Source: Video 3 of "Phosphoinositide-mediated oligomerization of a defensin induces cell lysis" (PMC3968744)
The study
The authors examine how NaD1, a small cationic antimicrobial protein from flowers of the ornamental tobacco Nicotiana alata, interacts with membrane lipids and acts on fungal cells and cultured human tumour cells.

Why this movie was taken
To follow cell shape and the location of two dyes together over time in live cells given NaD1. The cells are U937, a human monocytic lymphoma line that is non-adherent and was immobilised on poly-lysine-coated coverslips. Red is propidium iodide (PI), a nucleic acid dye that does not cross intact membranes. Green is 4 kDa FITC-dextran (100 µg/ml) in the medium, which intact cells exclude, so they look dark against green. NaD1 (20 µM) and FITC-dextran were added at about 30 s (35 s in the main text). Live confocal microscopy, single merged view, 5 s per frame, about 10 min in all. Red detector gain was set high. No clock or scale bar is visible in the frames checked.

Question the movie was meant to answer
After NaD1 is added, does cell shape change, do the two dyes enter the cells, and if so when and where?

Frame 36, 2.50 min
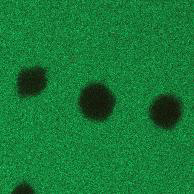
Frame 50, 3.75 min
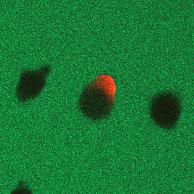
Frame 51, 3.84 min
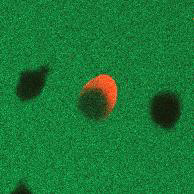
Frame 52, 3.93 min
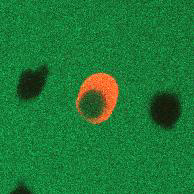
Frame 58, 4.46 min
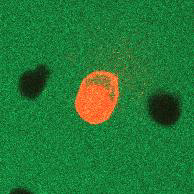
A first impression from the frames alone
PI stays in the bleb for most of a minute while dextran remains largely excluded. Seen: PI is detectable at the bleb by about 2.9 min, with a bright spot on its outer margin at 3.12 min and again at 3.66 min. The adjoining body stays unstained until about 3.75 min, and dextran rises only from about 3.66 min. The bright margin suggests entry through the bleb's own membrane and not at its neck. Inference: a small or intermittent opening admits PI first and later widens. PI could be held in the bleb by RNA capture, a narrow neck, or repeated partial resealing. PI's brightening on RNA also makes it the more sensitive reporter.

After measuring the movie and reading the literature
Red dye lingers while dextran slips past
In one tumour cell breached at a bleb by a plant defensin, red nucleic acid dye stayed near the entry point for about 45 seconds, while a few percent of the larger green dextran had already reached the far side of the cell, so the red patch need not mean a small hole or a closed bleb neck.

The cause of the red patch is untested: nothing in this paper separates dye size from dye binding. What follows rests on one cell of the two that take up dye in Video 3.

In that cell PI appears at the outer margin of a small bleb at frame 40, forms a compact spot in frames 42-45 and fades toward an unstained body until frame 49. The first reader saw this correctly. The source reports the same site and also says dextran enters from the bleb; Figure 8B shows the cell, with dextran still looking dark.

The claim that dextran waits until frame 49 fails. Green in the body centre is flat at 30.1 +/- 0.7, then climbs to 34.3 by frame 48 while the control cell stays flat. It is only a few percent of bath level, but it is present on the far side of the body too. From frame 43 to 50 dextran follows summed PI with a log-log slope of 1.09 +/- 0.09, and both surge together at frames 49-50. A closed neck is therefore unlikely, and a dextran-tight hole cannot account for the whole delay. It could account for frames 40-42, where dextran is about 1.8 standard errors below expectation.

My preferred account is that PI is captured near its entry point, probably by RNA, while dextran spreads freely. Support is indirect: a PI front along one HeLa process without a neck at its start, a similar one-ended pattern in a cell of Video 6, and a toy model with assumed parameters. The U-937 electroporation study describes propidium signal as transport plus binding, but also raises dye charge.

Several measurements go against a wider claim. The left cell shows dextran first, with a PI/dextran ratio that changes about tenfold, and its rim then reddens all round. An out-of-plane leak might explain the order but is not shown. Video 7 has no end-to-end front in its two stained GFP cells, the upper Video 6 cell stains almost uniformly, and many HeLa blebs stain later than the body. A drifting fixed-disc baseline also made the PI/dextran ratio appear to rise after frame 48.

Resealing has no support: PI keeps accumulating. So the event is already in the source paper. What remains is a small correction: in this cell, dextran enters earlier than it looks.

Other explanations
1. Small opening passing PI but not 4 kDa dextran, later widening. Against for f43-50: dextran is present and proportional to PI. For f40-42 it is favoured weakly (1.8 se). Probability that such a short PI-only stage is real: 0.2; that selectivity accounts for the whole 45 s: 0.05.
2. Narrow or closed neck. Against: dextran reaches the far body. A neck that slows PI somewhat is not excluded. 0.05.
3. Repeated resealing. The hot spot fades in f46-47 and returns, but summed PI keeps rising (8.4, 11.0, 11.7, 14.7, 20.3 k, f44-48), with one slow step at f45-46. Bleb movement or focus would do the same. 0.05.
4. PI is simply the more sensitive reporter. It explains part of the first frames in the centre cell. In the left cell the order is reversed: dextran 0.10 at f71 and 0.21 at f72 with disc red at z 2.1 and 4.3. An out-of-plane leak with PI captured there would do this, but the rim then reddens all round at f73-74, which a single side leak does not predict simply. Untested.
5. Body green from compression, red spill or shape change. Against: control cells flat, body red flat, far disc rises too. Partly against my reading: cell area correlates with centre green before entry (r 0.42). 0.1.

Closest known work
Nearest: PMC3968744 (source, passages and figures opened): same cell, same entry site, same visible dye order. Left over: early low-level dextran in the body, and a reversed order in the left cell.
PMC5910485 (passages read): propidium, YO-PRO-1 and calcein entering U-937 cells after electric pulses; propidium signal is described as transport, migration and binding, calcein looks uniform. Differs: electric pulses, no bleb. Its authors call fast spreading alone an unsatisfactory explanation and raise dye charge, which goes against using it as proof of my reading.
PMC4811302 (passages read): HBD-3 on U937, local protein accumulation, PI coinciding with bleb start; no PI/dextran timing in the passages.
PMC5253418 (passages read): NaD1 on MM170 cells, 4 kDa dextran against a mitochondrial dye at 30 s steps; no PI comparison in the passages.
PMC5386563 and PMC2568956: search openings only.

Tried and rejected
Thresholded bleb and neck masks: bleb green reflects thinness, and the mask fails after f51. Large fixed body discs drift with cell position (far-disc baseline sd 3.4); a tracking disc and small locally based discs agree with each other. First toy model gave a meaningless no-binding row and was redone. Resealing, looked for as a stop in PI accumulation, was not found. A general PI front and bleb-first staining, looked for in arrival maps of Videos 1, 6 and 7, were not found as general features. An earlier claim that PI and dextran keep one ratio was narrowed to f43-50 of the centre cell.

